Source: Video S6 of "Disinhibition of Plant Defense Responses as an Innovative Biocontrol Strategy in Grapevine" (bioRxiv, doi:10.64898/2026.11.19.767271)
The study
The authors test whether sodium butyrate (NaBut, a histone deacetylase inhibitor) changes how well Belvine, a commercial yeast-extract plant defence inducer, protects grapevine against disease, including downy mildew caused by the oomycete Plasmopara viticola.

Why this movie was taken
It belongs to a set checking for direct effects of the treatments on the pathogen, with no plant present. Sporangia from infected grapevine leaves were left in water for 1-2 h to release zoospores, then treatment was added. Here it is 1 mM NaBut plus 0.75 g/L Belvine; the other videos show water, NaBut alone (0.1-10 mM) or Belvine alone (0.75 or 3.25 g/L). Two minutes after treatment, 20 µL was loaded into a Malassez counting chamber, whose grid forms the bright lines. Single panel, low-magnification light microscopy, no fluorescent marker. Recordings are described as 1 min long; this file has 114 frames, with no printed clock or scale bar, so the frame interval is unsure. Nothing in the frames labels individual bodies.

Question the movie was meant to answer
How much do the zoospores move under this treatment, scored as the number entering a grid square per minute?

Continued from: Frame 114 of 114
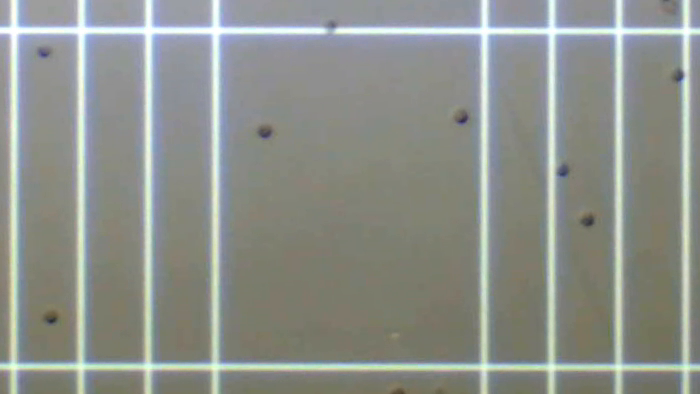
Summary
*Plasmopara* zoospores normally swim to stomata with two flagella, then encyst and germinate. Here no swimming is seen from frame 1 to frame 114. Eight or so dark, rounded bodies stay in nearly the same places, keep intact outlines, and show no bursting or germ tubes. The two inside the central rectangle were there at the start. The dark cells creep at most about 2 µm over the whole recording, where swimmers in the water recording advance about 11 µm in every frame.

The one visible change is near the upper right edge. A pale body emerges faintly beside a grid line from about frame 20, becomes ring-like by about frame 66, and drifts several micrometres, less than its own width, before the end. That is far too slow for swimming. Motility was already absent when recording began; encystment, flagellar failure and death remain possible.

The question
Zoospores show no detectable movement in this field under 1 mM NaBut plus 0.75 g/L Belvine: none enters the central rectangle in 114 frames, a score of zero. The pale body stays outside and doesn't alter the count. Swimmers out of focus are visible as blurs in the companion recordings, and none passes here.

The companion recordings make the zero meaningful. Zoospores swim actively in water and in NaBut alone at 0.1, 1, 5 and 10 mM, with typically several moving cells in view. So release, mixing and butyrate alone are unlikely to explain the stillness, and Belvine or its combination with NaBut is the probable cause. This movie cannot choose between those two without Belvine alone. It also shows no stopping event, and it is one sparse field per treatment. Another plant-protection product likewise cut *P. viticola* zoospore release and motility directly, besides inducing defences [PMC6068391].

Timing is uncertain. If these zoospores swim at about 110 µm/s, as used for *P. infestans* [PMC11554144], an 11 µm step means frames about 0.1 s apart, so the file would cover about 12 s rather than a minute. The zero would then be a shorter count than the stated score.

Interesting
1. The pale ring, about 12 µm across, could be an emptied sporangium drifting clear of the grid line or settling into focus. Similar pale rings lie among swimmers in NaBut-alone recordings, so it need not be treatment damage. I am confident that it emerges, not of its identity. A wider field, focal series and membrane-integrity dye would test this.

2. Two cells between the right-hand grid lines creep about 2 µm, assuming standard grid spacing. They may be unattached and moved by Brownian motion or weak flow, rather than glued down as cysts. Confidence is low, since still cells under 10 mM NaBut shift by about 1 µm too. Tracking many cells under gentle flow, with a cellulose-wall stain such as calcofluor, would help.

3. The dark bodies match the swimmers of the companion recordings in size, about 7 µm at half depth and 10–12 µm to the outer rim. They are therefore probably stopped zoospores or cysts rather than undischarged sporangia, so the zero probably reflects lost motility rather than failed release. Flagellar and wall staining would show whether they encysted or simply stopped, and washout would show whether they recover.

